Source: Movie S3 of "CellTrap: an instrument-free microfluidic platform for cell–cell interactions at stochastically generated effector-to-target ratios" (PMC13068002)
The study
The authors build a PDMS-on-glass chip with 1024 parallel traps that hold small numbers of immune and cancer cells together, and use it to follow immune–cancer cell interactions by live imaging.

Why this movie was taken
It belongs to the short-term calcium assay. Human NK92 natural killer cells, stimulated with IL-2 for 24 h, were loaded with the calcium dye Fluo-4 (green, brighter when calcium rises) and trapped with cancer cells. After a title card there are three panels, left to right: NK92 with U87 (glioblastoma), LS174T (adenocarcinoma) and K562 (leukemia). Each has a brightfield strip of one trap, the green fluorescence, and a plot of intensity against time. Narrow filter channels at the trap hold the cells; by design the trap is 30 µm wide. The assay was imaged with a 10× objective about every 10 s for 30 min; a clock in seconds is printed and reads 970 s at the end. No scale bar is visible in the frames supplied; the cell ratio in each trap is not stated.

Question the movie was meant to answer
How does the calcium signal of a trapped NK92 cell behave over time with each of the three cancer lines?

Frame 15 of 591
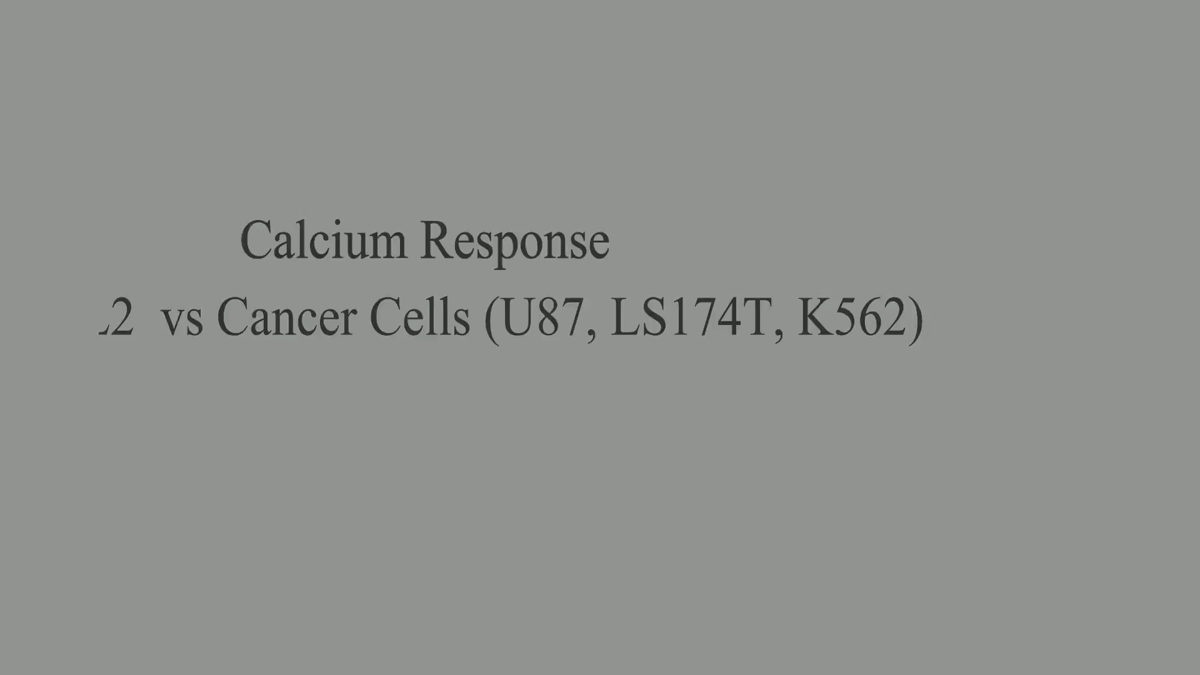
The system is a natural killer cell line, NK92, confined with tumour cells so that contact is likely and any calcium response can be followed in single cells. In other work, NK cells read a target through activating receptors such as NKG2D and the natural cytotoxicity receptors, balanced against inhibitory receptors for MHC class I. When activation wins, PLCγ makes IP3, the ER releases calcium, and STIM1 opens Orai1 channels, whose sustained influx supports release of perforin and granzyme granules at the synapse. IL-2 keeps NK92 cells growing and armed, so these cells should be primed before they meet a target.

Fluo-4 will report cytosolic calcium in the NK92 cells, although a single-wavelength dye also changes with loading, bleaching and focus. The three partners probably offer different signals: K562 is a classic NK target with very little MHC class I, whereas U87 and LS174T are solid-tumour lines that may engage the receptors differently. The experiment asks whether the size, timing or persistence of the calcium signal differs among them.

No cell is visible yet; this frame is a title card naming the calcium response and the three targets, so resting calcium and contact state remain unknown.

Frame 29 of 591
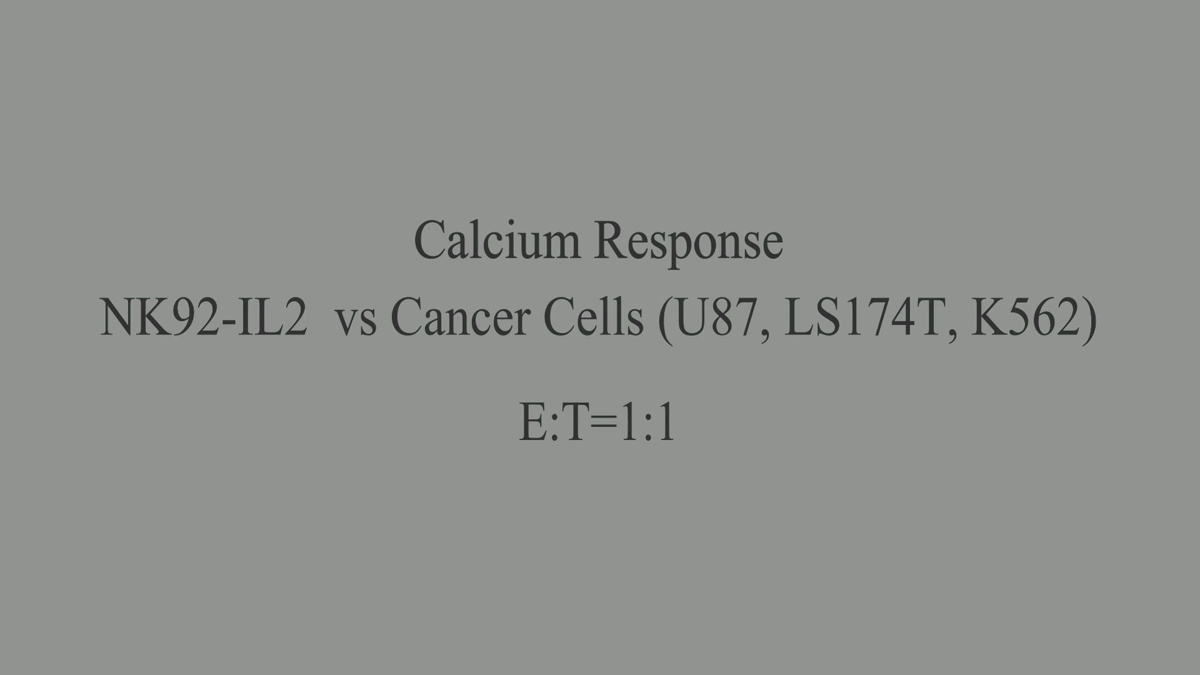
Each NK92 cell should face a single tumour cell, because the completed title card now gives the effector-to-target ratio as 1:1, a detail we lacked before. If each trap holds just one pair, a Fluo-4 rise can be tied to one possible partner. The NK92 cell cannot spread its attention over several targets, and no second killer can add to the damage or compete for the contact. Differences among U87, LS174T and K562 would then more likely reflect the ligands on each target and how well the pair touches, although single pairs also carry the natural cell-to-cell variability of NK92 cells. The ratio alone could also mean equal numbers of several cells, so the brightfield view has to settle it.

No cells are shown yet, so nothing can be said about contact, resting calcium or response.

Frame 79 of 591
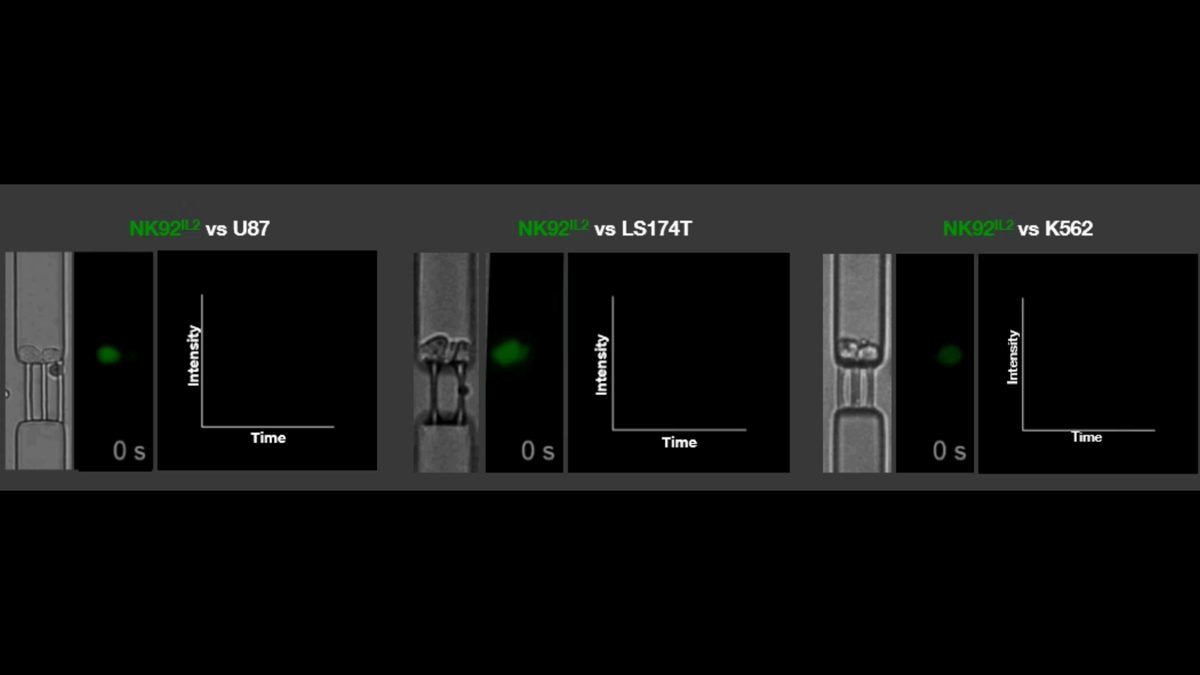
Each NK92 cell starts the recording already pressed beside its tumour partner, held at the mouth of the filter channels, so contact begins before 0 s and the clock times imaging rather than first touch. In the U87 and K562 traps brightfield shows two neighbouring cells, one clearly loaded with Fluo-4, which fits a single NK92-target pair; the U87 target carries only a trace of signal. The LS174T trap looks crowded because the NK92 cell is two-lobed: a smaller Fluo-4-filled lobe is wedged between its main body and the target, although a second small loaded cell there can't be excluded. Flow probably brought the cells together, so touching need not mean that an adhesive, signalling synapse has formed.

The NK92 cell facing LS174T is the broadest, but its body is about as bright as the one facing U87; the one facing K562 is about half as bright. Some cells may already be signalling, but dye loading, cell size, focus or display scaling could produce the same ranking. K562's low start therefore doesn't show weak recognition. With all three plots still empty, each cell's change from its own start will be more informative.

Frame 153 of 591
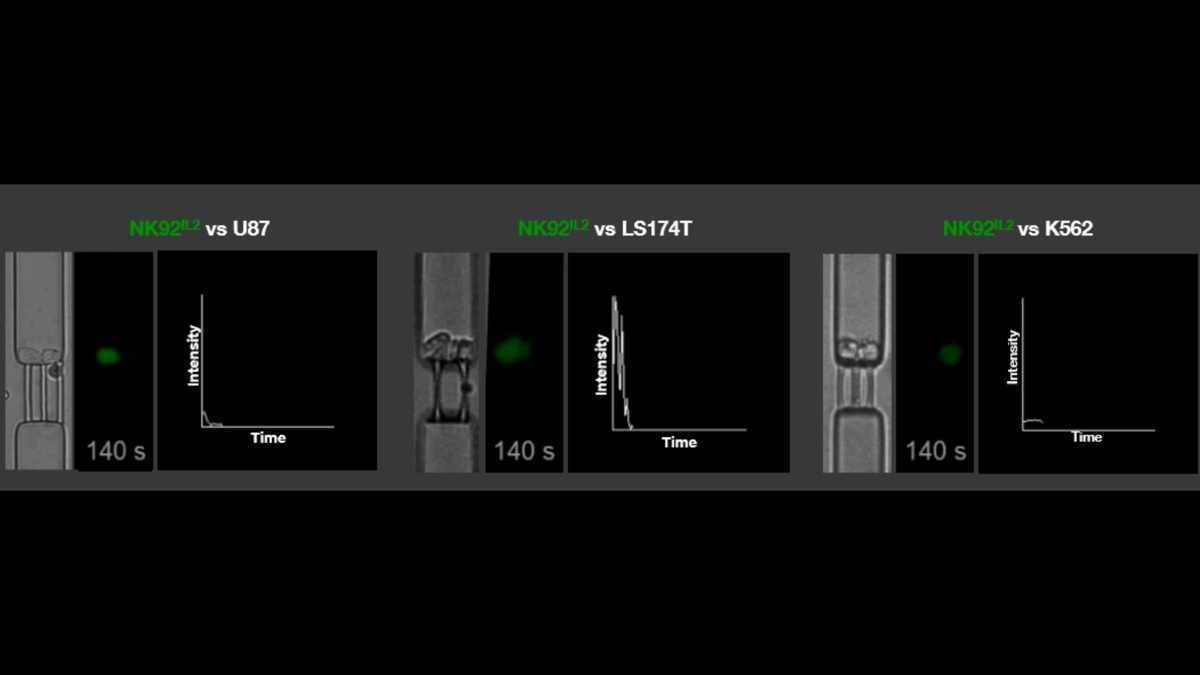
The NK92 cell facing LS174T fires a brief calcium burst and then clears it. Its Fluo-4 signal peaks at about 10 s, falls steeply by 40-50 s, jumps back to a slightly lower second peak at about 60 s, and reaches the plot floor by about 120 s. The trap drifts a little sideways, but the cell's outline, the background and the sharpness of the trap do not jump at the peaks, so movement or focus is an unlikely cause. Two peaks about 50 s apart would fit repeated IP3-driven ER release, with SERCA and plasma-membrane pumps removing calcium between them. The lack of a plateau suggests that Orai1 influx was not sustained, perhaps because contact triggered signalling without stabilising a synapse; squeezing during loading could also have set it off.

The cell is still visibly fluorescent at the floor, so the plot is offset and its brightness partly reflects dye loading or size. The U87-facing cell shows only a small early decline, under a tenth of its starting signal, which bleaching could explain, and the K562-facing cell stays low and nearly flat.

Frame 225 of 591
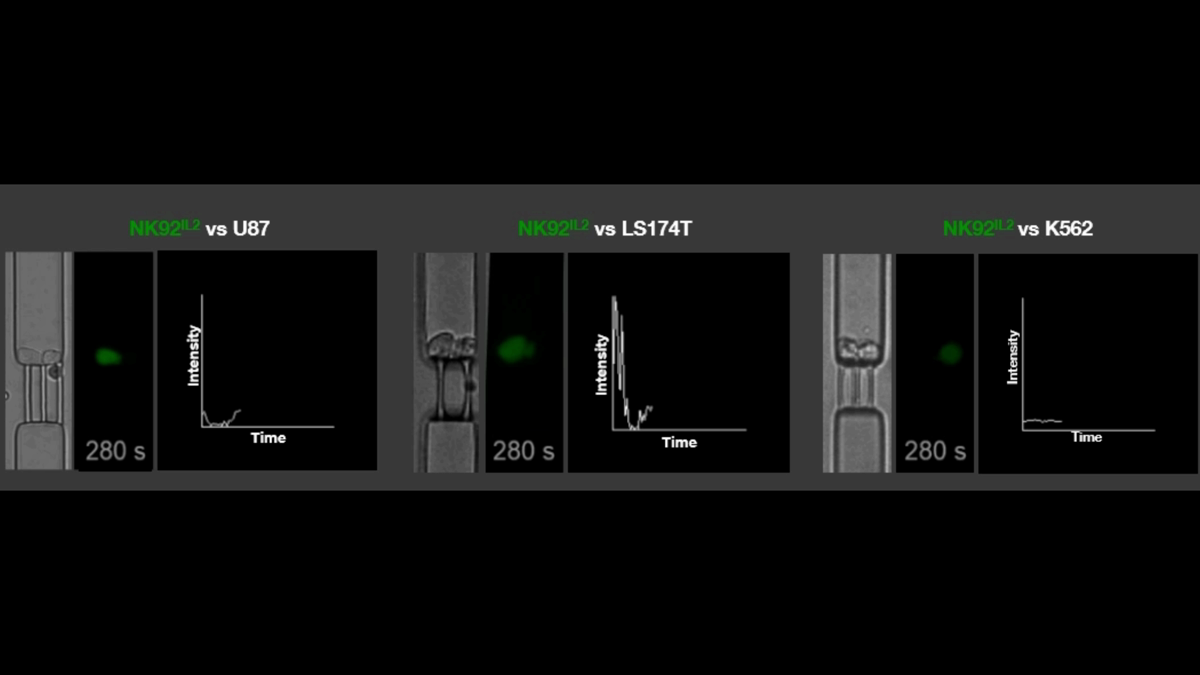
The NK92 cells facing LS174T and U87 enter a second, slower calcium phase. Beside LS174T, the Fluo-4 trace leaves its floor at about 180-190 s, dips, then climbs unevenly to roughly a fifth of the first peak by 280 s. Beside U87, the signal stays low until about 200 s, then rises gradually to about its starting level. Over the same minutes the U87-facing cell slumps toward its target, its edge spreading along the filter mouth, so contact is probably being strengthened as calcium returns. Slow, uneven growth over a minute or more fits renewed receptor signalling with store-operated influx through Orai1 slightly outpacing the pumps. So my earlier suggestion that the LS174T contact failed to sustain influx was premature.

The U87 recovery also weakens bleaching as the cause of its early decline, since bleached dye would not recover. Both pairs remain in contact, but drift, most plausible in the LS174T trap, could add to these modest rises. The K562-facing cell stays nearly flat: no detectable response yet, despite K562's reputation as a sensitive target.

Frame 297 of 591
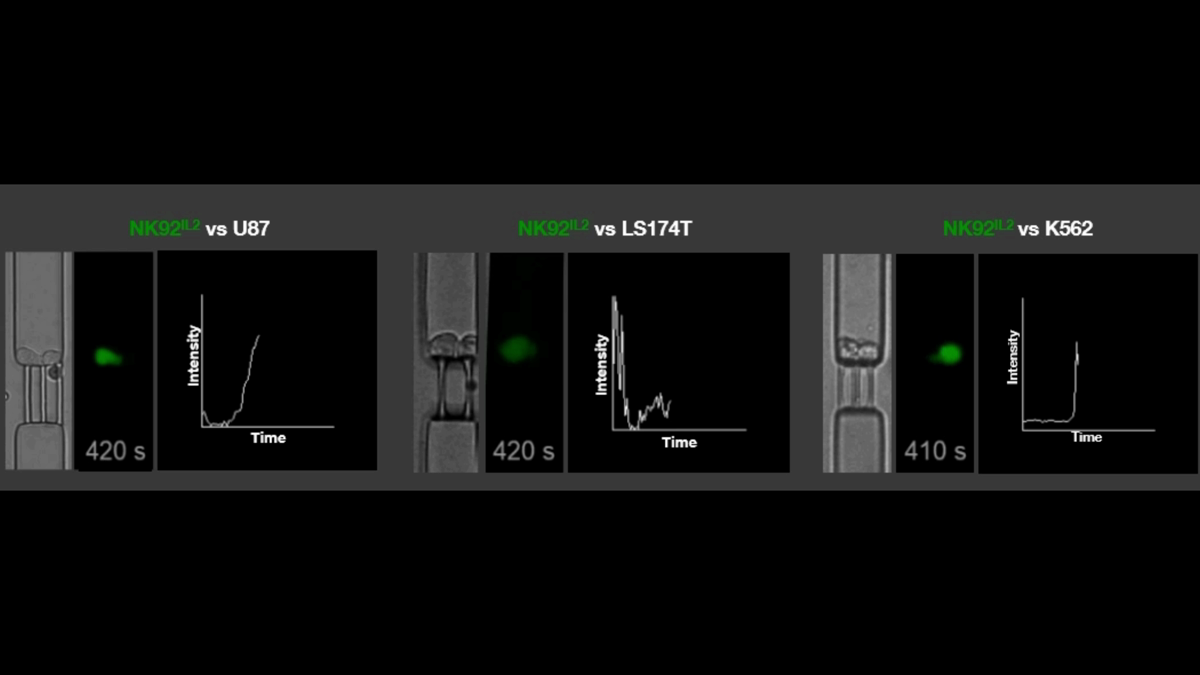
The NK92 cell facing K562 switches on abruptly after a long silence. Its Fluo-4 trace creeps up from about 350 s, shoots from 370 s to a roughly fourfold peak at 400 s, and has already lost about a quarter of that rise by 410 s. Because the pair was already touching, this delay suggests that receptor signals, or a better-aligned contact, had to cross a threshold before triggering PLCγ and ER release. A short process toward its neighbour also becomes clear; a faint nub sat there from the start, so brighter dye probably reveals an existing contact protrusion.

The U87-facing cell instead ramps up from about 300 s to far above its starting level while stretching into a wedge along the filter mouth, its tip against the target. Such a long rise makes focus drift an unlikely explanation, and Orai1 influx outpacing the pumps more plausible. The LS174T-facing cell's second phase peaks weakly near 350 s, then drops and partly rebounds, so it is not building a steady plateau; its side lobe is shrinking as the cell becomes more compact.

Both strong rises could support granule release, but no killing is visible, and separate plot scales prevent comparing their sizes.

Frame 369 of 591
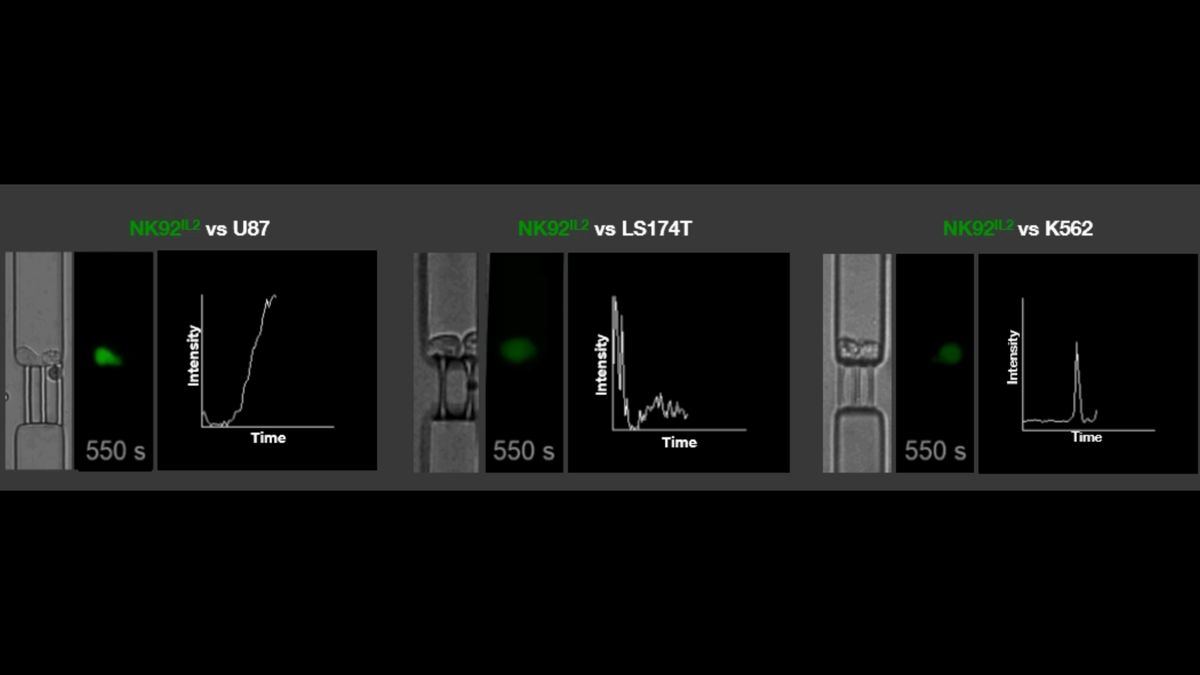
The U87 target changes state just as its NK92 partner's calcium nears its maximum. Until about 520 s the target is a smooth dome; from about 530 s its surface turns knobbly and keeps changing from one image to the next, while the NK92 cell beside it stays still. Sharp chip walls and a quiet neighbour argue against focus. This looks like blebbing, and in other work NK-cell killing is recognised as blebbing followed by lysis (PMC5216932), so a lytic hit is possible. U87 cells without NK cells can also look knobbly in this chip, however, and the target is still intact. The NK92 cell's Fluo-4 levels off at about 480-510 s, then edges up to a plateau at 530-550 s; influx and extrusion may be nearly balanced, though Fluo-4 approaching saturation could also flatten the curve.

The K562-facing cell shuts its spike off almost as fast as it started, near baseline by about 440 s. That fits ER release cleared by SERCA and plasma-membrane pumps, without lasting Orai1 influx. A small rise by 550 s hints at renewed signalling, and the process fades and faintly reappears with the dye.

The LS174T-facing cell fluctuates at a low level, perhaps through weak, intermittent release or measurement noise. Its side lobe has merged into the body, leaving one smooth boundary with the target. All pairs stay together.

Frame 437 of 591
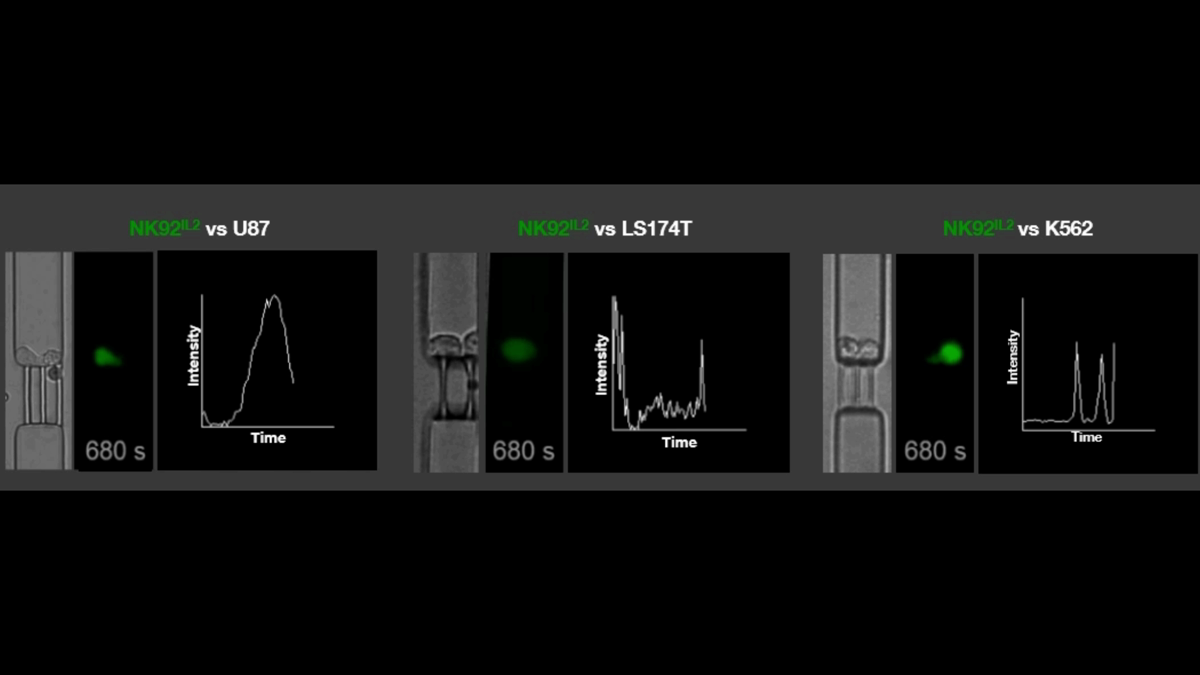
The K562-facing NK92 cell now fires repeatedly. Fluo-4 climbs from 550 s to a second peak near 590 s, returns to baseline by 630-660 s, then jumps by 680 s to about the height of the first spike. Intervals shorten from about 190 to 90 s, which suggests growing excitability, though two intervals are few. Repeated IP3-driven release with SERCA refilling fits, and modest Orai1 influx probably helps restock the ER. The process again brightens with each spike, consistent with dye brightness revealing it.

The U87-facing cell loses about two-thirds of its rise by 680 s, so the balance I proposed was temporary. Orai1 influx may be closing or extrusion winning; dye leakage is possible, but the cell keeps its outline. Its target keeps churning, with knobs forming and disappearing on its surface, so the target's agitation outlasts the effector's calcium peak, as expected if something lasting was done to it.

The LS174T-facing cell makes a brief spike near 660 s, roughly two-thirds of its initial peak, showing that its calcium machinery remains responsive.

All pairs stay together; the U87 target has not lysed.

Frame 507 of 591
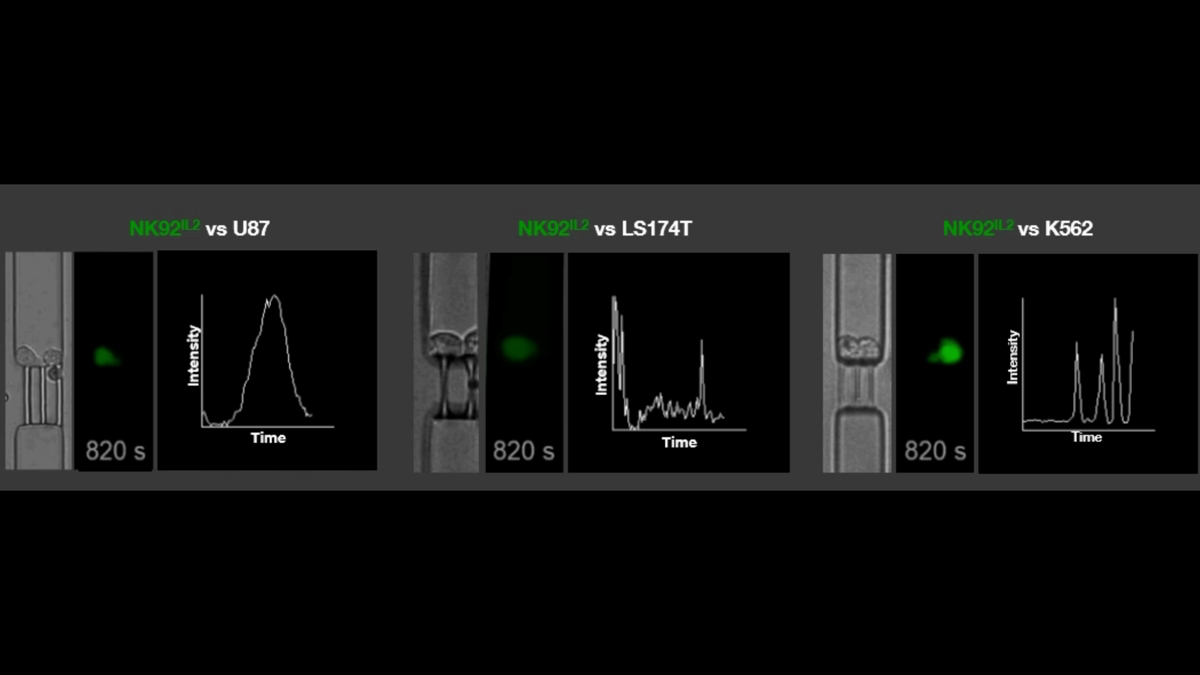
The K562-facing NK92 cell has settled into repetitive, all-or-none-like calcium firing. Its third spike peaks near 690 s at about one and a half times the first, Fluo-4 is back at baseline by about 760 s, and after a brief silence the cell fires again, reaching its fourth peak near 820 s. The taller spike probably reflects stronger IP3 signalling or a better-filled ER, and the full returns show that its pumps still work. The fourth spike comes about 130 s after the third, so the steady shortening of intervals I suggested doesn't hold. The cell also changes shape: by this spike its body bulges further into the trap.

The U87-facing cell completes one slow transient, levelling off by 780-820 s slightly below its starting value but above its early low, which fits Orai1 influx subsiding while extrusion continues and makes major dye leakage unlikely. Its target goes on blebbing or ruffling and is rounding up, yet keeps an intact outline. Damage with membrane repair, early apoptosis, or a live cell ruffling under confinement would all look like this.

The LS174T-facing cell's late spike was isolated, collapsing by about 690-700 s to low fluctuations.

All three pairs stay together, with no lysis.

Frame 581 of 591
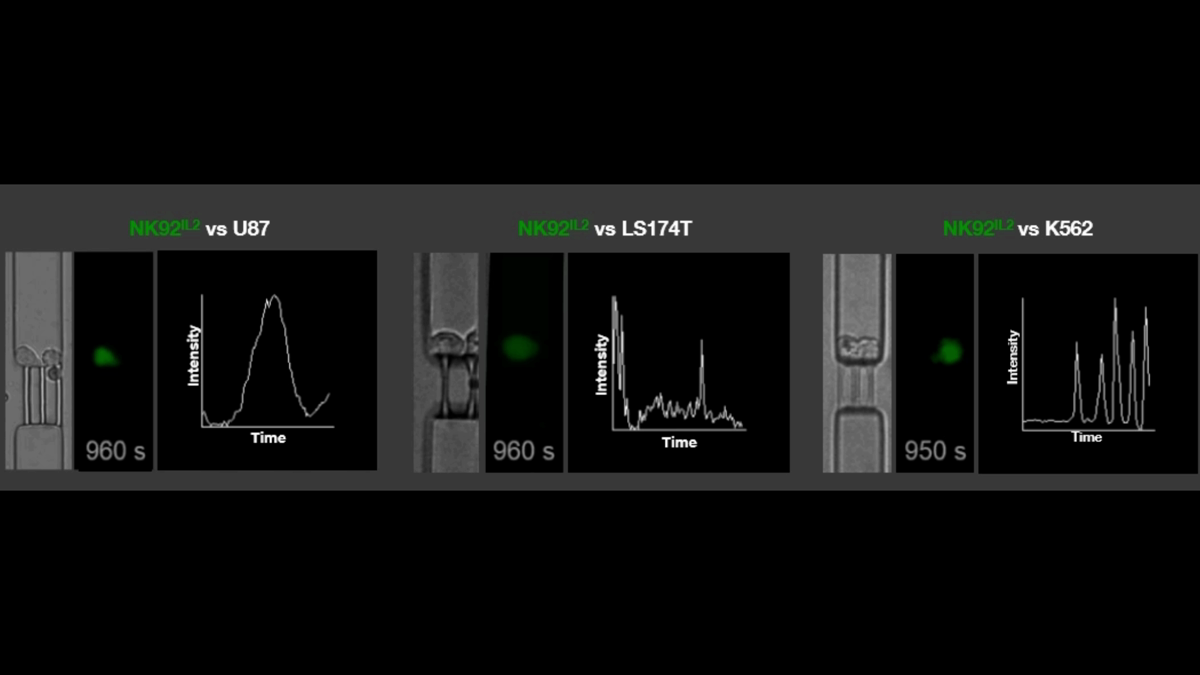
The K562-facing NK92 cell keeps oscillating. Its fourth spike is over by about 860 s, Fluo-4 dips below the original baseline near 880 s, and a fifth spike peaks around 920 s, nearly as tall as the third, then falls steeply. After the first interval, spikes come roughly every 100-130 s, which fits a fairly regular cycle of IP3-driven ER release and SERCA refilling, probably topped up by Orai1. The dip may be pumps briefly overshooting, though bleaching, focus or the cell's changing shape could contribute. Repeated pulses could still support granule release, which Fluo-4 cannot show.

The U87-facing cell starts a second slow rise after about 860 s, reaching about a quarter of its peak, so "one slow transient" was premature; influx is probably resuming. Its target is now nearly spherical and still restless, and a notch has opened between the two cells above a thin NK92 foot that still touches it. The LS174T-facing cell fluctuates weakly and drifts down toward its floor.

The pairs thus show three rhythms: slow wave, early burst with one late spike, and repeated firing. With one pair each, NK92 variability could explain these as well as target identity. No target has lysed, but only the U87 cell has visibly reacted.

